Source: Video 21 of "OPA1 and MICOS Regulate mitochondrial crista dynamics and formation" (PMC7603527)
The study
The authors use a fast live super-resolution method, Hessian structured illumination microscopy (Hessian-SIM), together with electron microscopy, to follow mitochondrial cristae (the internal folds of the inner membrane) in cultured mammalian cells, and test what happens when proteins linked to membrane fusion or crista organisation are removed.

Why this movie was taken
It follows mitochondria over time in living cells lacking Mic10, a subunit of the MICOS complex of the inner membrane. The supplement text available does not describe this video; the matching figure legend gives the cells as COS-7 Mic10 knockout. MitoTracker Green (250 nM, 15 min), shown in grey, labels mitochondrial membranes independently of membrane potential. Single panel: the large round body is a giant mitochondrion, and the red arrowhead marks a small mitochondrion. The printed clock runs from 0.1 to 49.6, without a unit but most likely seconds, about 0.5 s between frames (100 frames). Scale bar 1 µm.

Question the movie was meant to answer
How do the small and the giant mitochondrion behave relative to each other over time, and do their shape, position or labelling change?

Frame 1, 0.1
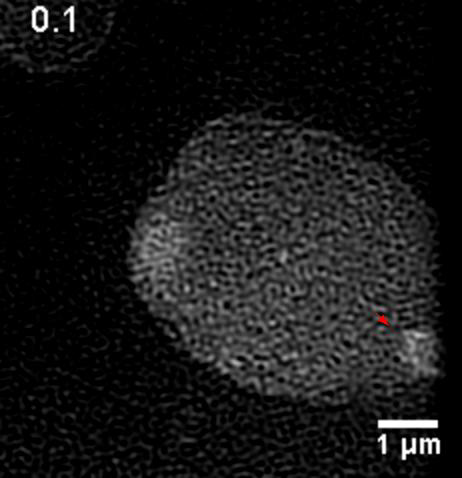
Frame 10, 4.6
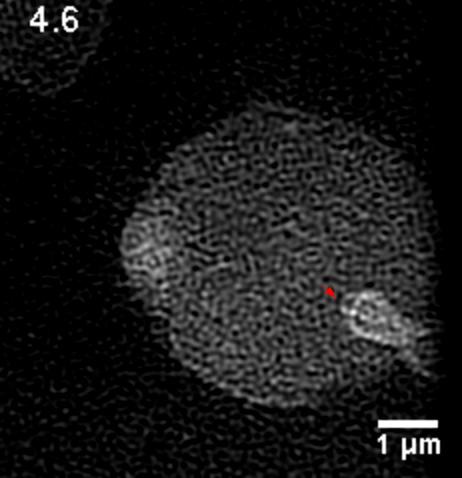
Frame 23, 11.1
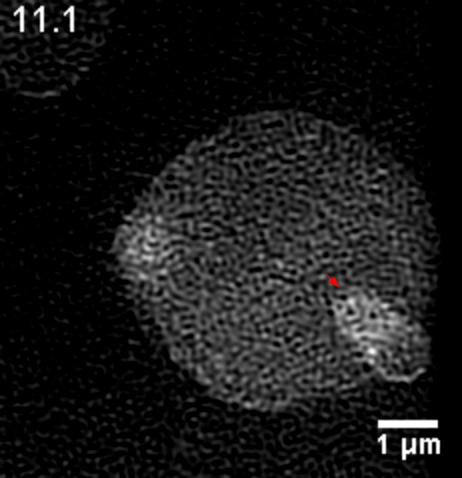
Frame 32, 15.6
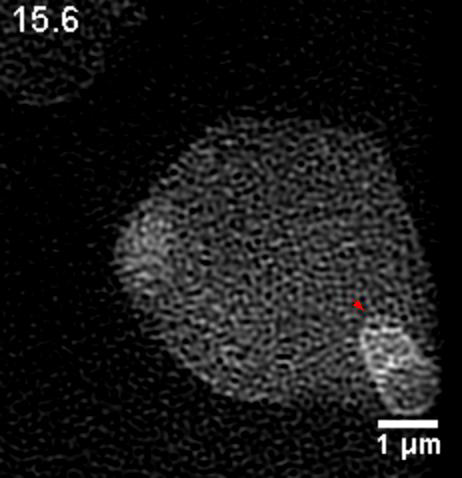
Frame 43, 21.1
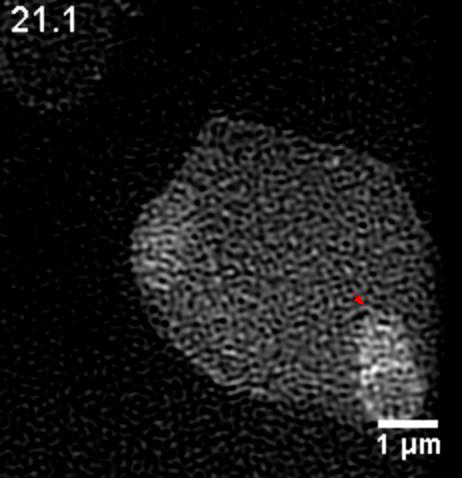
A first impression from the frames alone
A small mitochondrion moves from the giant's margin to wholly within its outline and stays a separate, sharply bounded compartment. Frames: the small body advances, retreats around 15, slides inward again, and from about 32 is surrounded on all sides by giant signal. Its rim persists and is sharpest after 40. Known: complete fusion would remove the intervening boundary. Inference: three states remain possible: simple overlap in depth, a pit in the giant's surface, or a mitochondrion lodged inside another. Arrested fusion after outer-membrane joining is a fourth. A true mitochondrion-in-mitochondrion state in Mic10-null cells would be unusual and could be a route to concentric or spherical inner membranes. One optical plane cannot choose.

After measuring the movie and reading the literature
Small mitochondrion overlaps a giant; entry not proven
In a cell lacking Mic10, a small mitochondrion slides across the outline of a giant one, partly back out and in again, and stays a distinct body; the authors call this entry, but a single image plane cannot tell entry from one lying over the other.

The question is whether a small mitochondrion in a Mic10-null cell really goes inside a giant one. If so, its inner membrane could become a free sphere within the giant, as the source paper proposes. The tests that would decide this (a z-series, an outer-membrane marker, a wild-type control) cannot be run on these files.

What is seen. In this one pair the small body comes in from the right edge of the field, crosses the giant's outline by about 1 µm, slips back 0.5-1.0 µm between frames 28 and 37, and advances again. From about frame 60-66 the giant's outline can be followed round it. It stays brighter than its surroundings, with a rim and an inner bar, so complete mixing does not occur in these 50 s. Late sharpening is greater than the giant's noise growth, although noise and display processing add to it. The start is less informative: the giant's right margin there is largely the image border.

What it may mean. Across the two COS-7 movies three small bodies cross a giant's outline. One comes fully out again, whole and sharp, before re-crossing; this one slips partly back; the third is not seen to leave. All three end within the outline. Reversibility in two of three, and blurring and refocusing here while the body moves, suit passage over or under the giant better than one-way engulfment. Other measurements went the other way. The rear lobe is no brighter when surrounded than when partly outside, and the Video 20 body over its giant falls short of the sum of the two signals. The giant's margin briefly retracts where the body crosses. These suit a groove, contact or engulfment, though focus and field-edge fading confound them. I put overlap in depth at about 60%, a groove at 25%, joined outer membranes or engulfment at 12%, full inclusion at 3%. The mechanism, and any role of Mic10, are untested.

The paper. The finding is already there: Fig. 7E is this movie, its legend says the small mitochondrion entered the giant, and Fig. 6F draws the mechanism. Fig. 7E jumps from 12 to 30 s and so leaves out the outward slide; Fig. 7D appears to begin after the exit in Video 20. The spherical cristae seen by electron microscopy are separate evidence that this critique does not touch. Engulfment by megamitochondria has been shown elsewhere with z-stacks and FIB-SEM.

Verdict: a real observation, already published; "entry" is not established by the movies.

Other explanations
Pit or groove in the giant's surface (about 25%). For: local margin retraction f9-17; intensities short of addition in both movies. Against: no dark gap that could be told from reconstruction ringing; margin refills by f19-21.

Outer membranes joined, inner membranes separate: arrested fusion or engulfment, the authors' reading (about 12%). For: boundary persists; all 3 bodies end within the outline; intensities short of addition; FIB-SEM of other cells shows an inner sphere still joined to the inner boundary membrane (text). Against: 2 of 3 bodies move back out, one completely. Untested: no outer-membrane marker.

True complete inclusion by f100 (about 3%). For: enclosed outline from about f66. Against: the same reversibility; no z-data seen for this pair.

Complete fusion: no complete mixing within the movie, since rim, bar and intensity step persist.

Imaging artefact as the whole explanation: excluded, because the body is bright, moves coherently and is structured. Late contrast is partly noise or display amplification.

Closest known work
Nearest: PMC7603527 (source, opened): same event, same hypothesis, same movie. What is left beyond it is only a caution: the reversible motion in the movies that the figure panels pass over.

PMC7361284 (opened, passages): human Mic10-KO cells mostly have a large single crista sheet paralleling the inner boundary membrane, rarely onion-shaped and with tubular junctions to the boundary membrane; re-expression remodels the sheets, and lamellar cristae form without mitochondrial fusion. A fusion-independent origin for concentric membranes is therefore plausible (inference). No live engulfment in the passages read.

PMC10336010 (opened, passages): hypoxic megamitochondria engulf lysosomes, located inside by confocal z-stacks and FIB-SEM. Similar topology with the depth evidence missing here; the cargo is a lysosome.

PMC11885689 (opened, passages): review of inner-membrane fusion; nothing on nested mitochondria in the passages returned.

PMC5138035 (not opened; abstract): yeast lamellar cristae depend on the fusion machinery; a related idea, not this event.

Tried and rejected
Segmentation at 1.35x giant level leaked into the brightened giant margin late; a fixed threshold also leaks after about f75, so the area growth in a check is not reported as biology. Intensity addition against replacement was tested at fixed discs, along-axis profiles and in Video 20. I first read the rear lobe's brightening as added giant signal, then rejected this because it brightens while moving outward; the test does not favour overlap and is counted against it. A dark gap round the body cannot be used, since the reconstruction produces dark/bright ringing. The yellow-arrow body in Video 20 was only viewed, not measured. Searches on nested mitochondria returned intramitochondrial bacteria and reviews, with no independent live record of mitochondrion-in-mitochondrion entry.

